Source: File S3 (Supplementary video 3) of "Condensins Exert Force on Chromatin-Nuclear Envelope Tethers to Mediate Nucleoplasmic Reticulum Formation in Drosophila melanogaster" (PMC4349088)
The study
The authors use the large, postmitotic polytene nuclei of Drosophila melanogaster third-instar larval salivary glands to ask whether chromatin compaction by condensin II affects the shape of the nuclear envelope, including the nucleoplasmic reticulum (NR: envelope structures lying within the nuclear space). Condensin II activity is raised by overexpressing its subunit Cap-H2 from a heat-shock-inducible driver.

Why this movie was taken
Fixed samples cannot show how envelope structures behave over time, so dissected glands were filmed live in PBS. The nuclear pore protein Nup107 is tagged with GFP and marks the nuclear envelope (grey/white on black); chromatin is not labelled. From the text, this should be a Cap-H2 gland: larvae at 37° for 30 min, then 30 min at room temperature before dissection. Single panel, one nucleus, confocal. The methods give z-stacks with 2 µm steps every 3 min for 45 min; the nucleus can shift between z-slices. No clock or scale bar is visible in the frames checked, and the file's exact time span is unsure.

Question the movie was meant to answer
Do the shape of the nuclear envelope and any envelope-marked structures inside the nucleus change over the imaging session, and if so how?

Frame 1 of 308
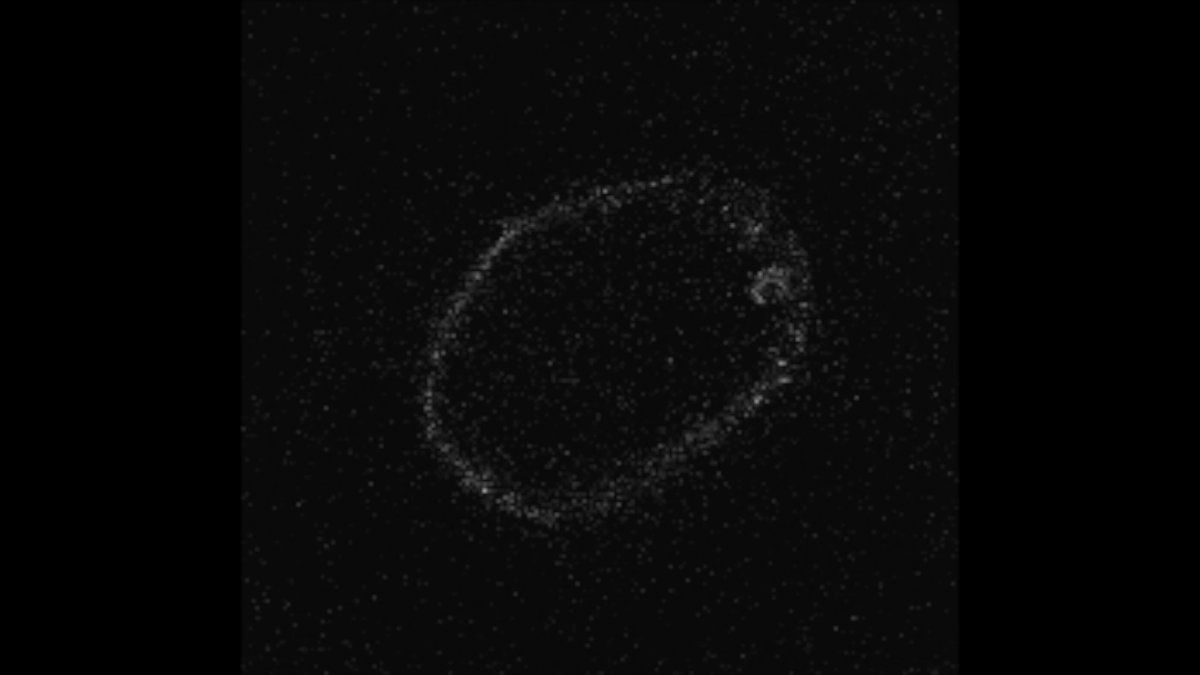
This salivary gland cell has left the mitotic cycle and carries a giant nucleus packed with polytene chromosomes, bundles of many aligned DNA copies. A double-membrane envelope, backed by lamina, encloses them. Nup107 belongs to the scaffold of the nuclear pore, which in other non-dividing cells turns over very slowly, so Nup107-GFP should trace where pore-bearing membrane lies. Chromatin touches this envelope at many sites, so compaction by condensin II could, in principle, pull membrane inward. Raising Cap-H2 tests that idea; the chromatin itself is unlabelled, so any force must be inferred from envelope shape.

At the start the nucleus is an elongated ovoid with a largely continuous pore-bearing rim, straighter along one long flank and slightly angular in places. Most of the interior lacks signal above noise, as expected where chromosomes and nucleolus fill the space without membrane. The exception is at one end, where Nup107 marks a small hooked structure just inside the rim, with uneven envelope beside it. This is probably a local infolding, a candidate for early nucleoplasmic reticulum, though one optical section cannot show whether it connects to the surface. The broader, fainter rim stretches probably reflect envelope sloping through the section. Heat shock came before filming, so this need not be an unperturbed baseline.

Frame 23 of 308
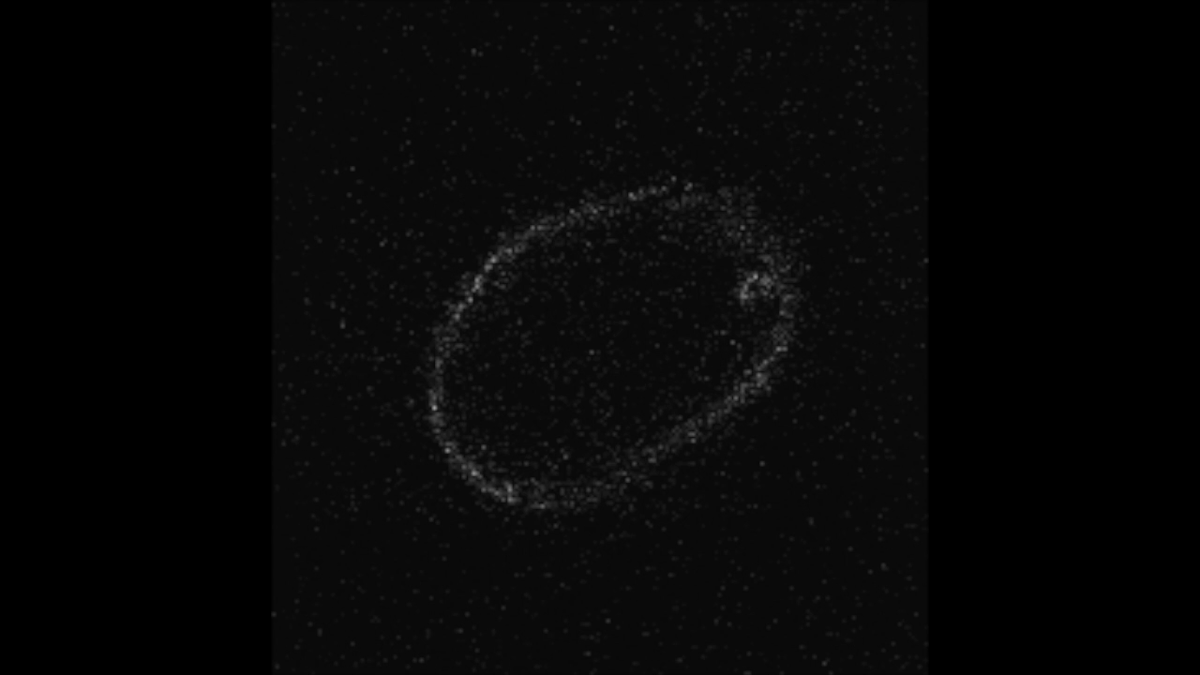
The nucleus keeps its overall form, and its one internal membrane structure persists. Nup107 again marks a small arch just inside the envelope at the same end, as bright against the rim as before and in the same relation to it. This makes random noise unlikely and strengthens the case for a real pocket or fold of pore-bearing membrane. Whether it joins the surface envelope is still unresolved, and the interior shows no convincing second structure.

The envelope reads smoother: the angular bends near the arch and on the opposite flank have softened, and the rim forms a more even ovoid. This could be slight relaxation of the lamina-backed sheet, but a small shift in focal level would look the same. The nucleus looks smaller only because this view is magnified about 5% less; corrected for that, its section area is within 2% of the first view, so it has neither shrunk nor swollen. So far, nothing shows the progressive inward pull expected if condensin II-driven compaction were actively deforming the envelope.

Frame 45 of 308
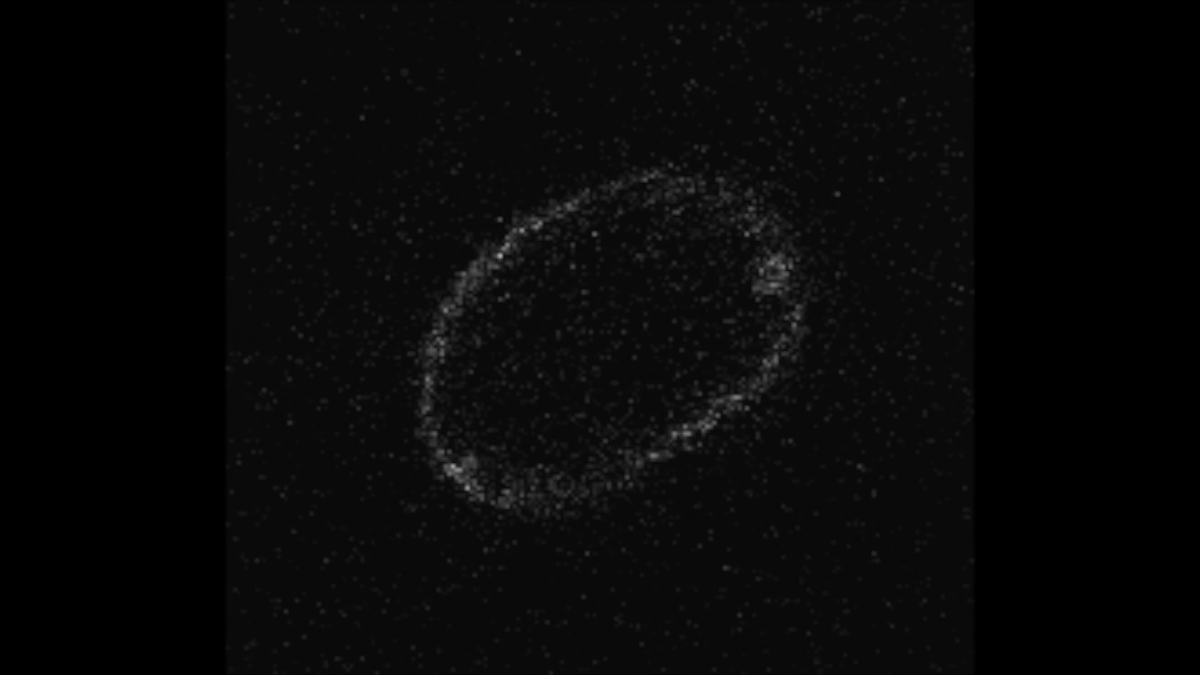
The nucleus is probably being cut at a different level here, so most of what looks like new folding cannot yet be credited to the envelope itself. Corrected for magnification, the section has about 11% less area, narrowing along both axes while its outline stays just as rounded. A section farther from the nuclear equator would do this; a real loss of volume between two 3-minute time points is less likely. The internal arch has become a compact, filled-looking patch closer to the rim, as the same pocket would if cut nearer one wall, and the touching signals do not prove continuity with the surface.

At the opposite end, Nup107 now marks a small thickening just inside the rim, a candidate second infolding that may lie only at this level. A tiny, faint ring also appears in the diffuse envelope along the adjoining margin, but it is near the noise level. The long flank running from there toward the first structure is sharper and slightly flattened.

Chromatin shortening while tethered to the envelope could pull membrane inward at several such sites. With everything changing in one step, that is not shown.

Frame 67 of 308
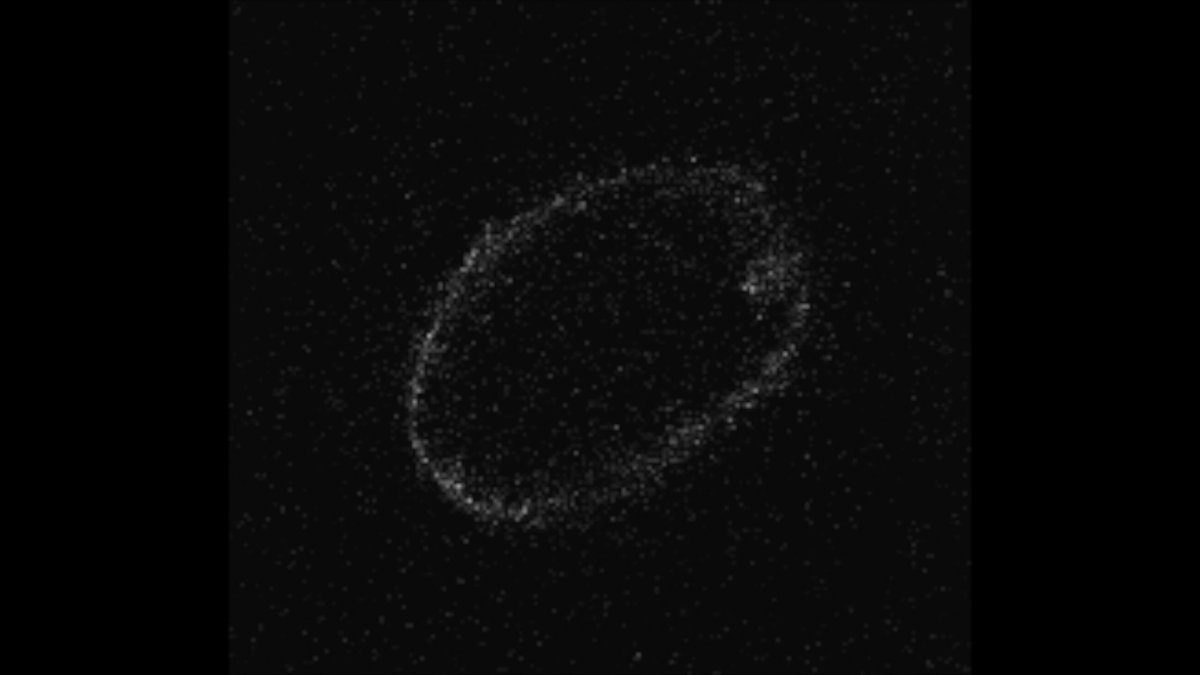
The nucleus has mostly gone back to its earlier appearance, which points to a change of section rather than a growing deformation. Its section area is about 10% larger than in the last view, close to the first two, and its outline again matches the ovoid seen before the section narrowed. An envelope does not readily lose and regain that much in two 3-minute steps, while a focal plane that wanders by a micrometre or two could sample it this way.

Next to the original internal structure, Nup107 marks a broader, looser patch reaching farther from the rim, with diffuse signal linking the two, and the rim beside it turns at a sharper corner. This favours an infolding of the surface cut obliquely. Compacting chromatin tethered here could have drawn it in, but continuity is not proven and no inward movement is shown.

The thickening at the opposite end is fainter and lies closer to the rim, and the tiny ring is gone, so neither is supported as a new fold of the envelope. The long flank has turned broad and diffuse, suggesting a more sloping envelope in this section.

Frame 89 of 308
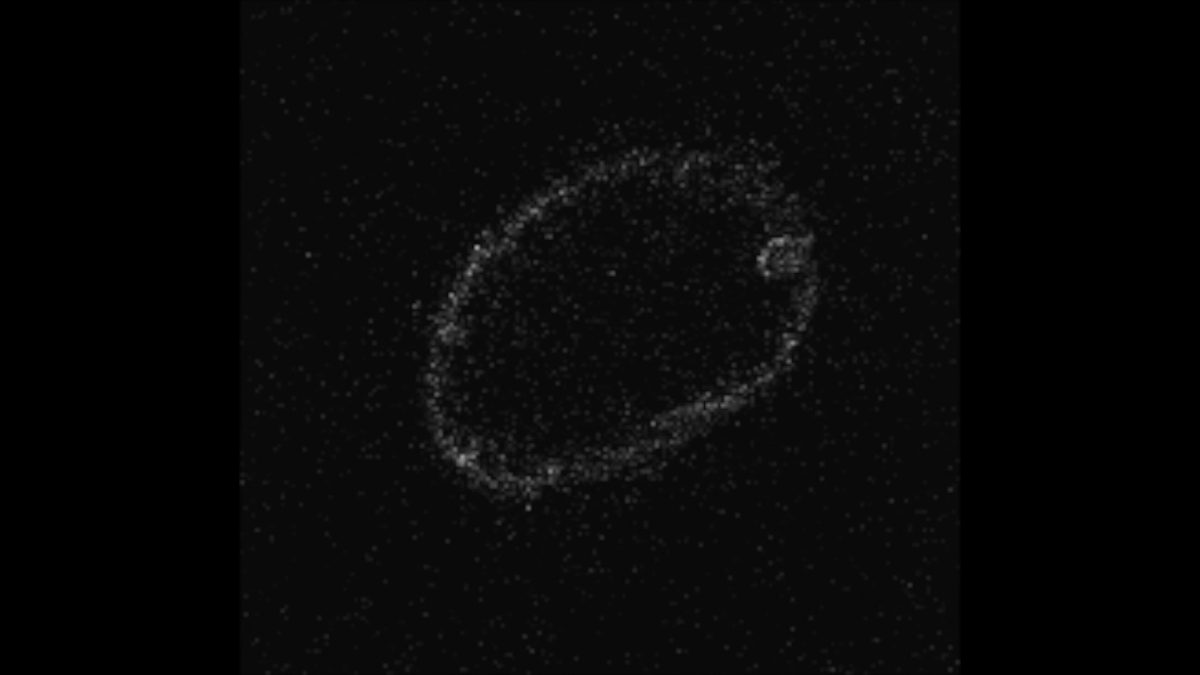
The internal membrane now looks like a hollow pocket. Nup107 outlines a small loop around a dimmer core, with its outer side meeting the rim, as expected if an infolding were cut across. Pores normally span both nuclear membranes, so such a loop would probably enclose a finger of cytoplasm, although neither cytoplasm nor an opening is visible. The previous loose patch was probably this fold cut obliquely, and the adjacent corner has softened.

The section is about 7% smaller than the last one at equal magnification, and the nucleus now closely resembles the view two steps back, down to the thickening at the opposite end. The nucleus therefore seems to be sampled alternately at two levels, with the envelope differing little within each. This argues against both general shrinkage and rapid refolding, and it makes the opposite-end thickening a probable feature of one level. The long flank is flatter and slightly concave, with a sharper inner edge, and could be starting to buckle inward. A faint new thickening on the neighbouring flank is too weak to call a fold.

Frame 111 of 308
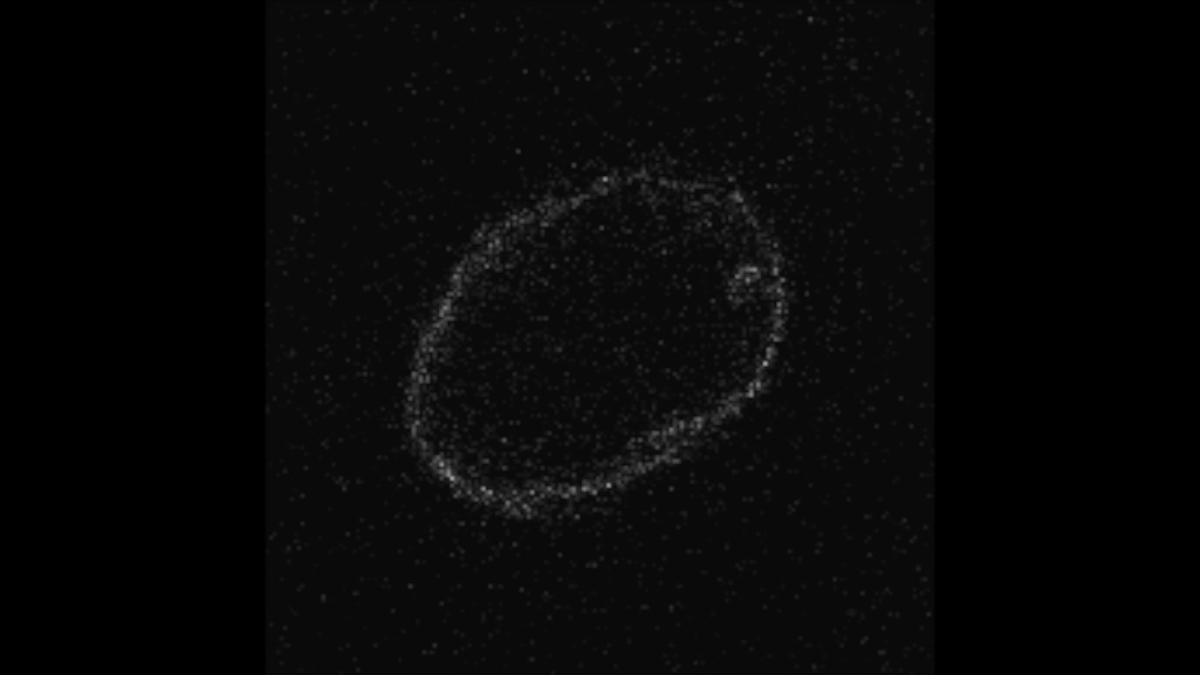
The internal pocket persists, but in this section its membrane stands apart from the surface envelope. Nup107 marks a small, incomplete hook with a dark gap between it and a thin rim that runs continuously past. An infolding cut away from its neck would look like this, with its connection above or below the plane; a detached membrane would too. Its survival at the same site through all these views favours a stable structure over one being pulled steadily inward.

The nuclear section has widened again by about 8% in area and resembles the earlier, larger views, so the plane has probably returned nearer the equator. The thickenings at the opposite end and on the neighbouring flank have smoothed into the rim, as they would if they lie only at the other level; their absence here does not show that the envelope unfolded. Along the long flank, the pore signal broadens into what may be two layers, and the flank keeps a shallow concavity, a candidate shallow fold or simply sloping envelope. The corner near the pocket and the flatter shoulder on the opposite flank leave local tension possible. There is no sign of compaction-driven shrinkage at this level.

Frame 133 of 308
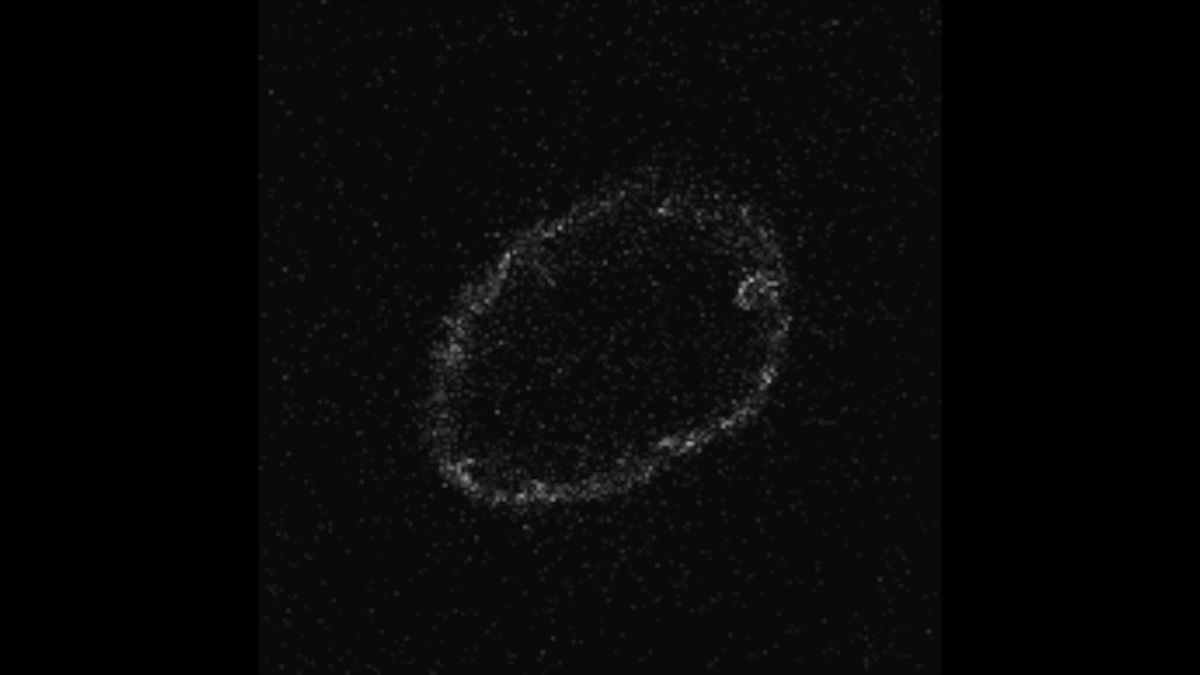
The pocket again looks like an infolding of the surface envelope: Nup107 outlines a brighter, nearly closed loop lying close to the rim, with only a narrow gap. That weakens the detached-membrane alternative, although an open neck is still not resolved. The stronger signal probably means more of the fold lies in this section, since scaffold pores are unlikely to have been added so quickly.

The other apparent folding is largely a return to the smaller section. The profile is about 9–11% smaller in area at unchanged magnification and matches the last small view closely, and the opposite-end thickening reappears with it as a small inward hook. Its repeated presence at this level makes it a probable fixed irregularity of the envelope there, not a fold forming now. On the flank opposite the long one, the envelope bends at a corner and a faint strand seems to run inward, a candidate new fold, but the strand is near noise. The long flank's apparent double layer has mostly gone, though its shallow concavity remains with a bright spot at mid-length. Within this level the nucleus has hardly changed over some 12 minutes, so steady chromatin-driven shrinkage is not seen so far.

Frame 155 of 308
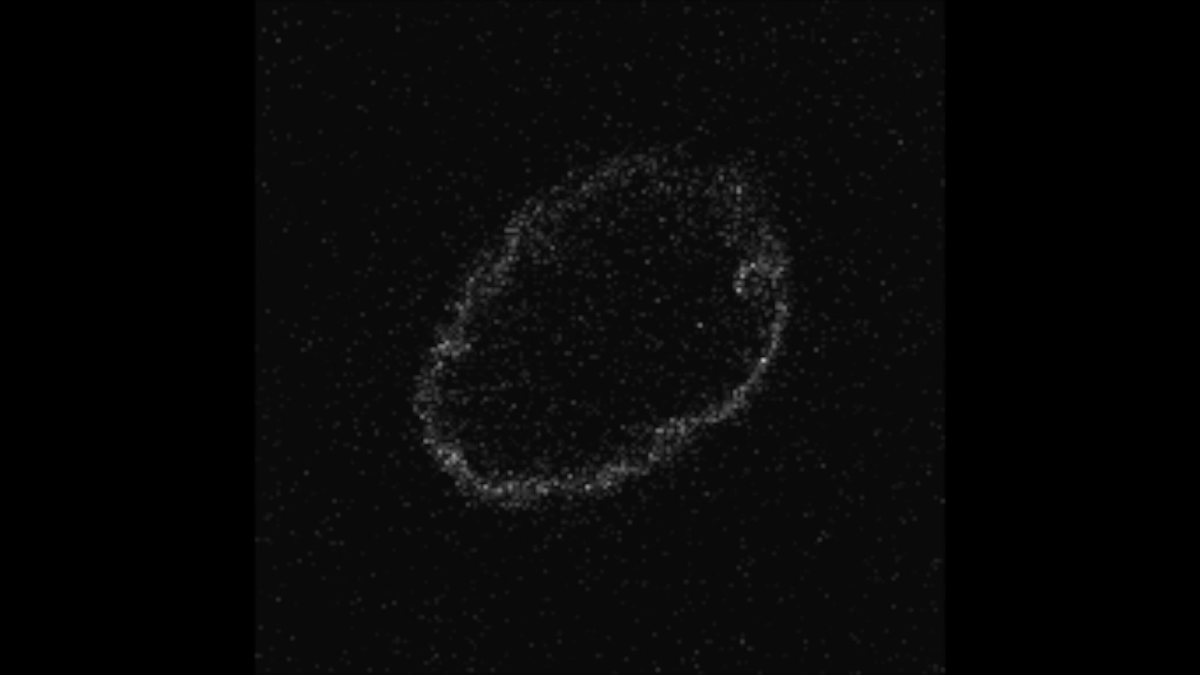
The flank opposite the long one is now indenting, and this is the first outline change not seen at either of the earlier section levels. Near the far end from the pocket, the Nup107-marked rim turns in at a notch with a short inward spur, while the envelope just beyond bulges outward and the flank above it has become slightly concave. The long flank keeps the shallow mid-length concavity it already had. Inward pull on chromatin-tethered patches, with slack envelope bulging between them, would give this lobed shape. Osmotic change or a buckling lamina could too, and some contribution from tilt remains possible.

The Nup107 rim is also brightening: its mean signal is about 40% above the start, on an unchanged background. Pores are unlikely to be added at that rate, so existing pore-bearing membrane is probably crowding together or being sampled more fully, though GFP intensity in one section cannot separate these.

The pocket persists as an open hook beside the rim, consistent with a stable infolding cut at another level. The faint inward strand has faded, so I would drop it as a candidate fold. Nuclear area is about 4% larger than in the last view, so there is no abrupt shrinkage.

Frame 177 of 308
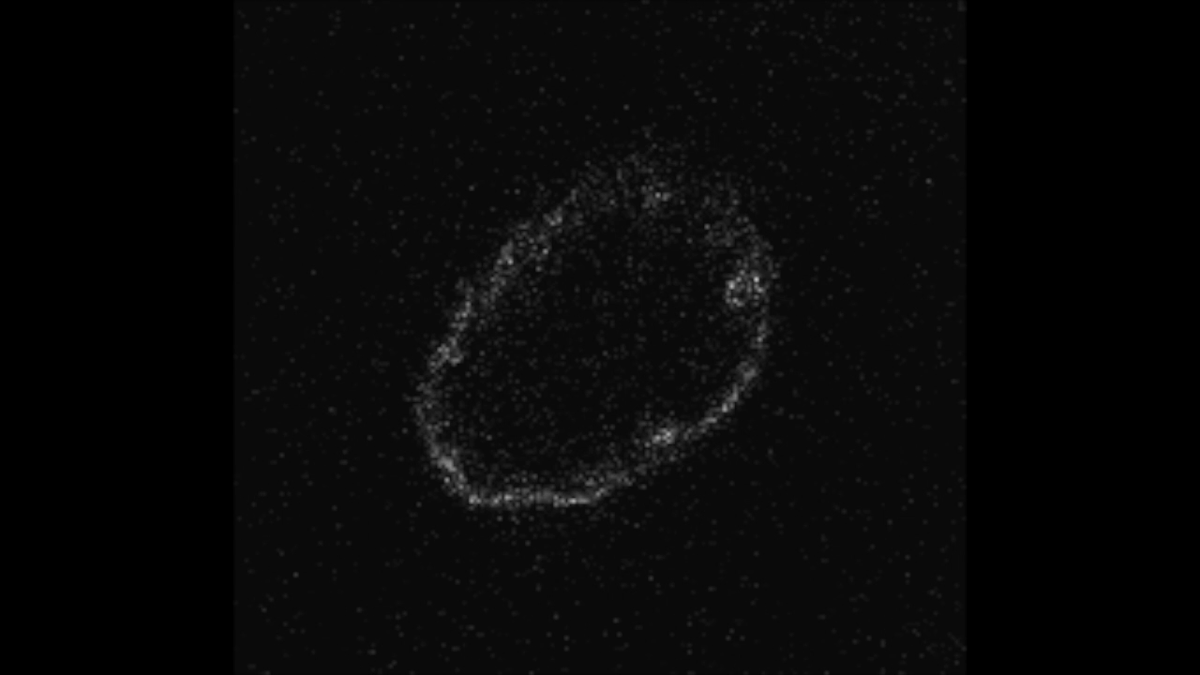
The envelope stays indented on both long sides, so the lobing that began on the facing flank was not a single-view accident. The notch there has softened to a small inward point, but the bulge beyond it and the concavity above it persist. On the long flank, Nup107 now marks a bright, compact patch just inside the rim where that flank is concave, joined to it by diffuse signal. An indentation followed by internal membrane at the same site is what inward pull on chromatin-tethered envelope would produce, although a slanting cut through a shallow dip could also look like a patch. Its brightness more likely reflects pore-bearing membrane crowded or lying flat in the section than newly made pores.

The original pocket again appears as a nearly closed loop around a dim core, now close against the rim, which supports a lasting hollow fold rather than one that extends inward. Farther along the opposite flank the envelope has a stepped, partly doubled rim, perhaps an overlapping fold. The profile is about 6–9% smaller in area than in the last view at the same magnification, losing roughly 2–5% along each axis, so a section farther from the equator explains it better than narrowing or contraction.

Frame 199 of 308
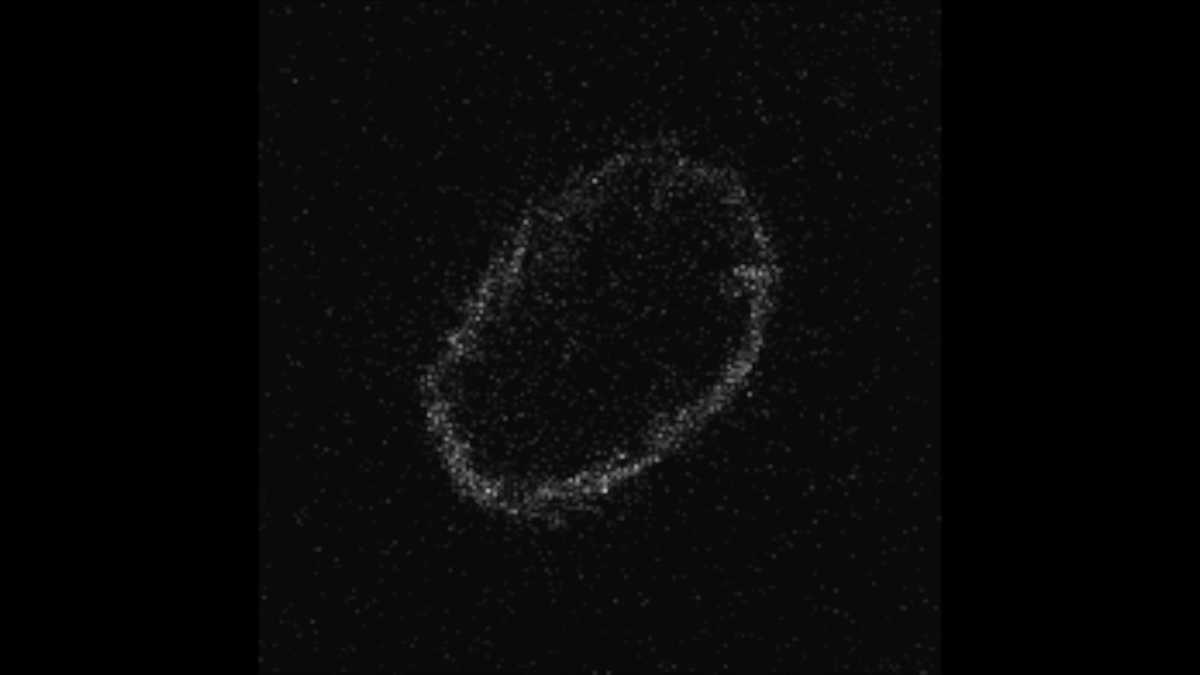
The original pocket is becoming shallower. Nup107 marks it as a short spur running straight inward from the rim with a faint arm beneath, lying nearer the surface than the standing loop or hook seen for most of the session. The spur meets the envelope with no visible gap, which favours an infolding attached to the surface, although an open neck is still unresolved. Membrane may be sliding back into the surface here, or the section may be leaving the fold.

The compact patch on the long flank has given way to a broad, diffuse band along a gently curved rim. A shallow dip sampled at another level, or one that relaxed, would explain this better than a fold growing steadily under chromatin tension.

The opposite flank runs between two corners and remains slightly drawn in, including near its lower bend, while its stepped, doubled stretch has largely resolved into one rim. The nucleus is also changing proportions: its long axis has swung by about 15° from its direction two views earlier, more than its surface features have turned, and its profile is longer again but not wider. Reshaping would do this, and so would tilt; tension between chromatin anchorage sites or lamina buckling could flatten the flank.

